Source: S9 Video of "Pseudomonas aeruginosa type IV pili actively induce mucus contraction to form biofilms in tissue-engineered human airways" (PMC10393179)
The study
The authors grow primary human bronchial epithelial cells as a tube inside a collagen/Matrigel gel ("AirGel"), with air in the lumen. The tissue differentiates and secretes mucus. They put P. aeruginosa in the lumen and film live by spinning disk confocal microscopy, comparing wild type with mutants affecting surface filaments or secretion.

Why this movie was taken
It shows the ΔpilH mutant of strain PAO1, described as hyperpiliated (type IV pili), on airway mucus. Orange: bacteria, expressing the fluorescent protein mScarlet. Green: mucus, labelled before infection with the fluorescein-conjugated lectin jacalin, which binds glycans. Overlap of the two looks yellow. Single panel, 18 frames. The printed clock runs from 95 to 180 min, about 5 min per frame, apparently counted from inoculation. Frames are probably maximal intensity projections of z-stacks (stated for the related figure, not for this movie). Scale bar 50 µm.

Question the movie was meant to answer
How do the ΔpilH bacteria and the labelled mucus behave over time, in distribution, shape and position?

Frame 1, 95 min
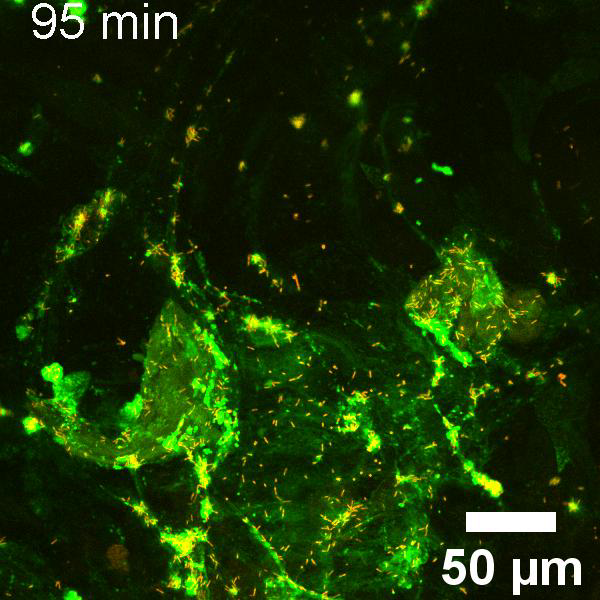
The airway epithelium here lines a lumen and secretes mucus, a hydrated network of glycosylated mucins that normally traps microbes so that beating cilia can clear them. Jacalin reports the glycans in that mucus, and mScarlet reports *P. aeruginosa*. The bacterium's type IV pili extend, attach and retract under motor power, which drives twitching on surfaces. PilH is a response regulator of the Chp system that controls pili, and its loss leaves cells hyperpiliated. The experiment asks whether extra pili change how bacteria gather on mucus, and whether their retraction can pull a soft material out of shape.

At 95 min the bacteria have already colonised the mucus unevenly. Many remain single rods spread over the faintly labelled sheet in the lower centre, while others crowd onto dense clumps, strands and the rounded mass at the right, where individual rods are still resolved. The mucus is just as patchy: thick deposits edge a broad crescent-shaped body at the left, thin strands link some clumps, and the upper lumen surface holds little label beyond small bacteria-bearing specks. The straight strands may be under tension, but one frame cannot tell bacterial pulling from uneven secretion, ciliary transport or earlier handling.

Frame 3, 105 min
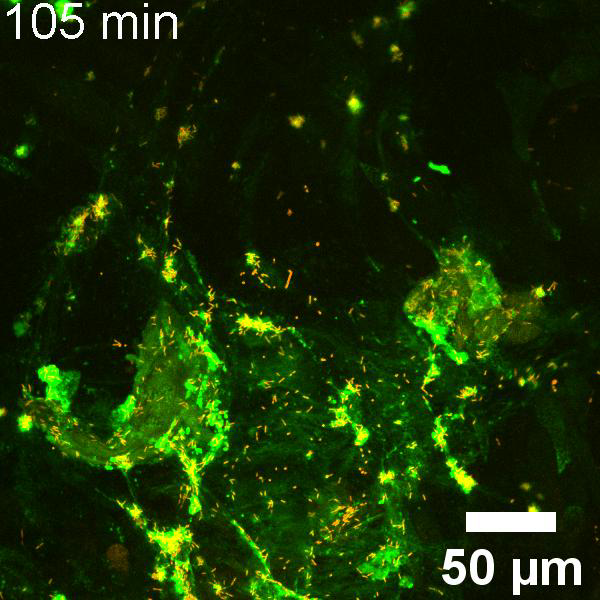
The mucus is already sliding and contracting over a still epithelium. Most of it slides one way, from the chain of clumps below the rounded mass toward the crescent: the crescent by about 4 µm in 10 min, the sheet by 6, its denser far patch and the chain by 10–11, and a satellite clump beyond the chain by about 22, mostly within the first 5 min. Faint epithelial outlines move less than 1 µm, so this is not stage drift, and the rounded mass moves only about 1 µm, so it is probably anchored. The lower strand now curls and spans less distance, while the oval deposit at upper left draws in around its bacteria without joining the slide. A small bacteria-bearing clump has also closed on the rounded mass.

Rods on the sheet change position, but about as many remain single as before, so growth is unlikely to explain the compaction. Probably, pili from clustered bacteria bind mucus and each other, and retraction shortens the network between them. The shared direction also fits flow, ciliary transport or a pull from outside the view, though none of these readily explains deposits tightening in place. There is no pilus-free control here.

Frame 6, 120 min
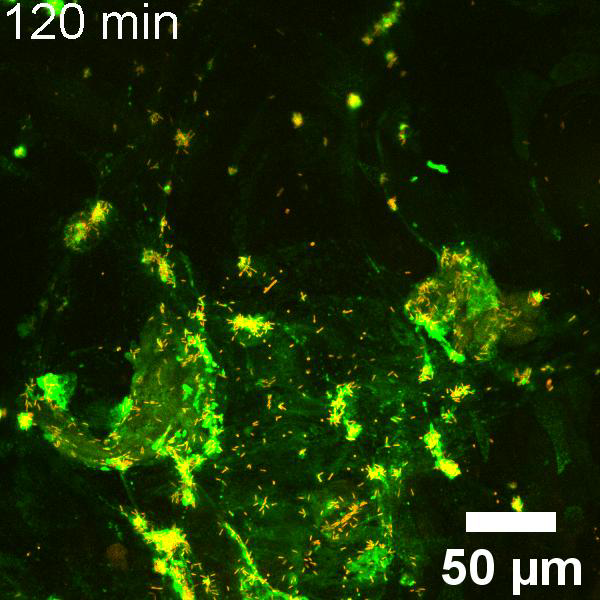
The bacteria-laden mucus keeps contracting, now in many local centres. The oval deposit at upper left shortens by roughly a quarter into two dense knots, and two neighbouring clumps above the crescent join within the first 5 min. Below the rounded mass, the curled strand collapses into a compact chain that shifts about 10 µm inward, while its thin link to the upper fragment fades and may have parted. At the crescent's free tip, a mucus knob and column bearing few rods sink into one lump as rods gather at their base.

The shared slide slows but continues, carrying the sheet about 4 µm and its dense patch 7 µm the same way as the chain, so part of the chain's travel may not be its own contraction. A bright mucus fragment at upper right with few or no visible bacteria keeps its shape, and epithelial outlines stay put. Deposits tightening in place therefore favour local bacterial pulling over general mucus shrinkage, though the fragment is not a true control. On the sheet, some single rods gather into a small, loose radiating group. Probably the extra pili hold cells to each other as well as to mucus.

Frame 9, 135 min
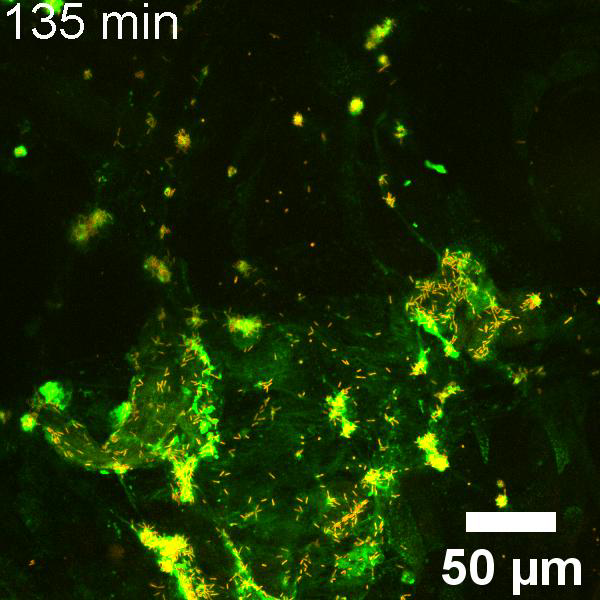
The bacteria keep compacting mucus at many separate centres, and neighbouring centres are now joining. The chain below the rounded mass shortens by roughly a quarter and shifts several micrometres toward the sheet; a smaller cluster above stretches down toward it, and a satellite clump follows inward by about 8 µm. On the sheet, two adjacent clusters fuse, and the elongated deposit at upper right shortens and thickens. The bacteria-poor fragment nearby largely keeps its shape, still favouring local pulling over general shrinkage. Each fusion probably pools more retracting pili, though elastic recoil of stretched mucus could help.

The sheet itself is not cleared: many rods remain single and change position, but their number begins to fall as rods gather into groups. The small radiating group there spreads into an irregular patch rather than tightening, so not every contact between rods becomes a pulling centre. Fading of the upper deposits and the rounded mass may partly reflect a focal shift, not mucus loss.

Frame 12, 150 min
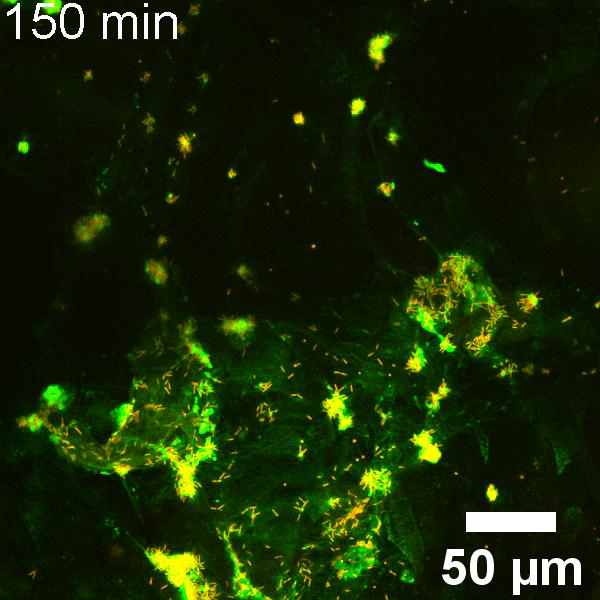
The bacteria are still gathering mucus, mostly by joining neighbouring clumps. At upper right, the elongated deposit draws down about 8 µm, taking up the small clump below it within 5 min, and a bacterial pair farther down becomes one aggregate. The satellite near the sheet becomes a single compact body and moves about 5 µm inward.

The densely colonised deposit below the crescent now moves most: its upper end withdraws steadily by roughly 15 µm, away from the crescent. The mucus strip lower on the rounded mass shortens, and the piece hanging beneath it rounds up, still joined by a thin strand. At the crescent, the free-tip knob is now nearly spherical and the bacteria-bearing tip beside it starts inward by about 3 µm. The chain below the rounded mass shifts only 4–5 µm, less than earlier, perhaps because its slack is used up or anchored mucus resists further pulling.

The bacteria-poor fragment again barely changes, while the aggregates bristle with rods, consistent with collective pilus retraction, although pili are not visible. Many rods on the sheet remain single, so compaction has not recruited the whole population.

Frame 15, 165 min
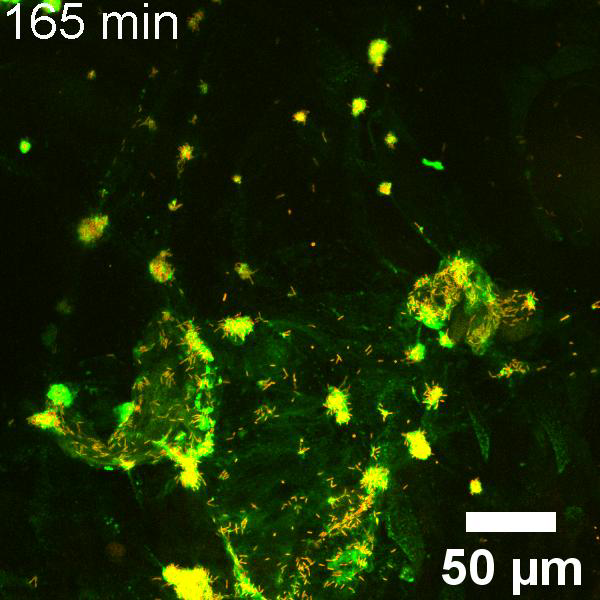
The bacteria are now pulling on larger pieces of mucus as well as tightening small clumps. The densely colonised deposit below the crescent withdraws its upper end by another 10–15 µm, trailing a thin mucus tether, while a separate thin strand still hangs from the crescent's underside. The crescent's bacteria-rich free tip draws about 6 µm inward and tightens while its far edge moves only about 2 µm, so the body shortens; its area shrinks by about 6% in 15 min, faster than before.

Near the sheet, the satellite moves about 10 µm toward the compacted chain, which shifts only about 5 µm. Above it, a loose elongated cluster gathers into a rosette. The clump beneath the rounded mass rounds up a few micrometres closer to it, joined by a thin strand, suggesting local tension rather than one common flow.

From 155 min, rods line up between the rounded mass and its right-hand neighbour, and by 165 min they bridge the gap, though a focal change may contribute. The upper deposits sharpen again, supporting focus rather than mucus loss as the cause of their earlier fading. Many sheet rods still remain unrecruited.

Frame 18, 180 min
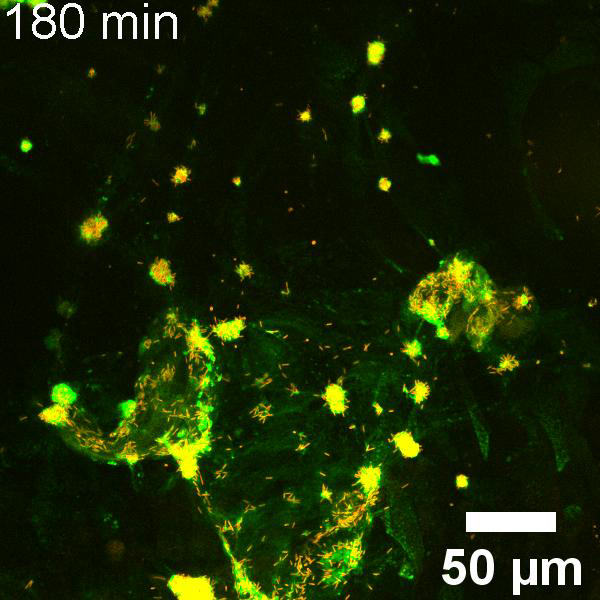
The bacteria keep tightening individual deposits and drawing them toward neighbours, so contraction has not reached an endpoint. Above the crescent, a trailing cluster gathers into a rosette and moves about 12 µm toward it, fastest in the last 5 min. The crescent's bacteria-rich tip withdraws another 5 µm inward, and the whole body shrinks by about 7% in area, its fastest loss yet. The rounded mass keeps its neighbours separate, but an elongated cluster beside it rounds into a rosette. Near the sheet, the satellite moves about 8 µm and the chain about 6 µm inward, so the chain's earlier slowing was not a final limit; epithelial outlines move only about 1 µm.

Rods now line the narrow path from the crescent's lower corner to the strand on the sheet, possibly along a mucus cable. The strand under the crescent and the lower deposit's tether are both still faintly visible but shorter, as if drawn in from their free ends.

The bacteria-poor fragment shifts 3–4 µm with nearby clumps, so it is a weak internal control. Collective pilus retraction remains the likely driver, but this movie alone cannot prove it. Some sheet rods remain single, about half as many as at 95 min, as others join groups.

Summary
Airway mucus is a soft glycan-rich network that *P. aeruginosa* can bind. Loss of PilH leaves cells with more surface pili and more single-cell motility [PMC12632253], and retracting pili probably pull both mucus and neighbouring bacteria inward. At 95 min rods already crowd onto clumps, strands and the rounded mass, while many remain single on the thin mucus sheet. In the first 10 min most of the mucus slides one way over a still epithelium, the far side moving most, then slows. By 105–120 min deposits also contract at separate centres: strands collapse and the oval deposit draws into two knots, later one compact body. From 135 to 150 min neighbouring clumps join. By 165 min the bacteria-rich deposit below the crescent has withdrawn and the crescent's tip is being pulled inward. At 180 min contraction continues: the crescent loses area faster late in the movie, about 23% in all. The satellite clump has travelled roughly 60 µm since 95 min, and the oval deposit has shortened from about 50 to under 20 µm. On the sheet the area covered by bacteria nearly doubles while isolated rods fall by about half, so growth or arrival adds to aggregation; neither by itself would draw in mucus.

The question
The ΔpilH bacteria and mucus become concentrated together. Spread deposits and strands turn into compact, rod-covered aggregates, which move toward neighbours and sometimes fuse. Larger bodies deform more slowly, and the thin sheet keeps a shrinking dispersed population. The descriptive question is well answered over this window; the cause only partly. Local convergence fits collective pilus retraction better than stage drift or growth, but pili are invisible. Companion movies help. A bacteria-free clip of what appears to be this same crescent shifts about 2 µm in 28 min with no measurable area change, so its later shrinkage needs the infection or time. In a pilus-less ΔpilA movie, mucus and bacteria flow together by roughly 20–25 µm in 30 min without gathering into compact aggregates, so flow could explain the early slide but not the tightening. Wild type also contracts mucus, filmed from about 6 h; these are single fields filmed at different times, so they do not give a fair rate comparison.

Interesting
1. Epithelium may be uncovered as mucus withdraws. Spindle-shaped, jacalin-labelled outlines beside the sheet emerge from about 110–120 min, where the chain has moved away, and become clearer by 165–180 min. This could expose cells to bacteria. Confidence is moderate, since focus may contribute; z-stacks with a membrane dye and bead-penetration assays would test it.

2. Some mucus rounds up with few visible bacteria. The knob at the crescent's free tip changes from a knob on a column to nearly spherical between 105 and 150 min, whereas in the bacteria-free clip the same arm stands tall and keeps its shape. Tension from bacteria at its base, hidden rods or gel relaxation could explain this. The shape change is clear, its cause uncertain; compare pilus-free infection of the same structure, and measure recoil after laser cutting.

3. Rods may follow stretched mucus. They lie along the crescent's lower arm, bridge the rounded mass and its neighbour by 165 min, and by 180 min line the path to the sheet's strand. Tension could align fibres and guide twitching. Confidence is low; track single rods at seconds resolution and cut the strand, using retraction-deficient mutants as controls.

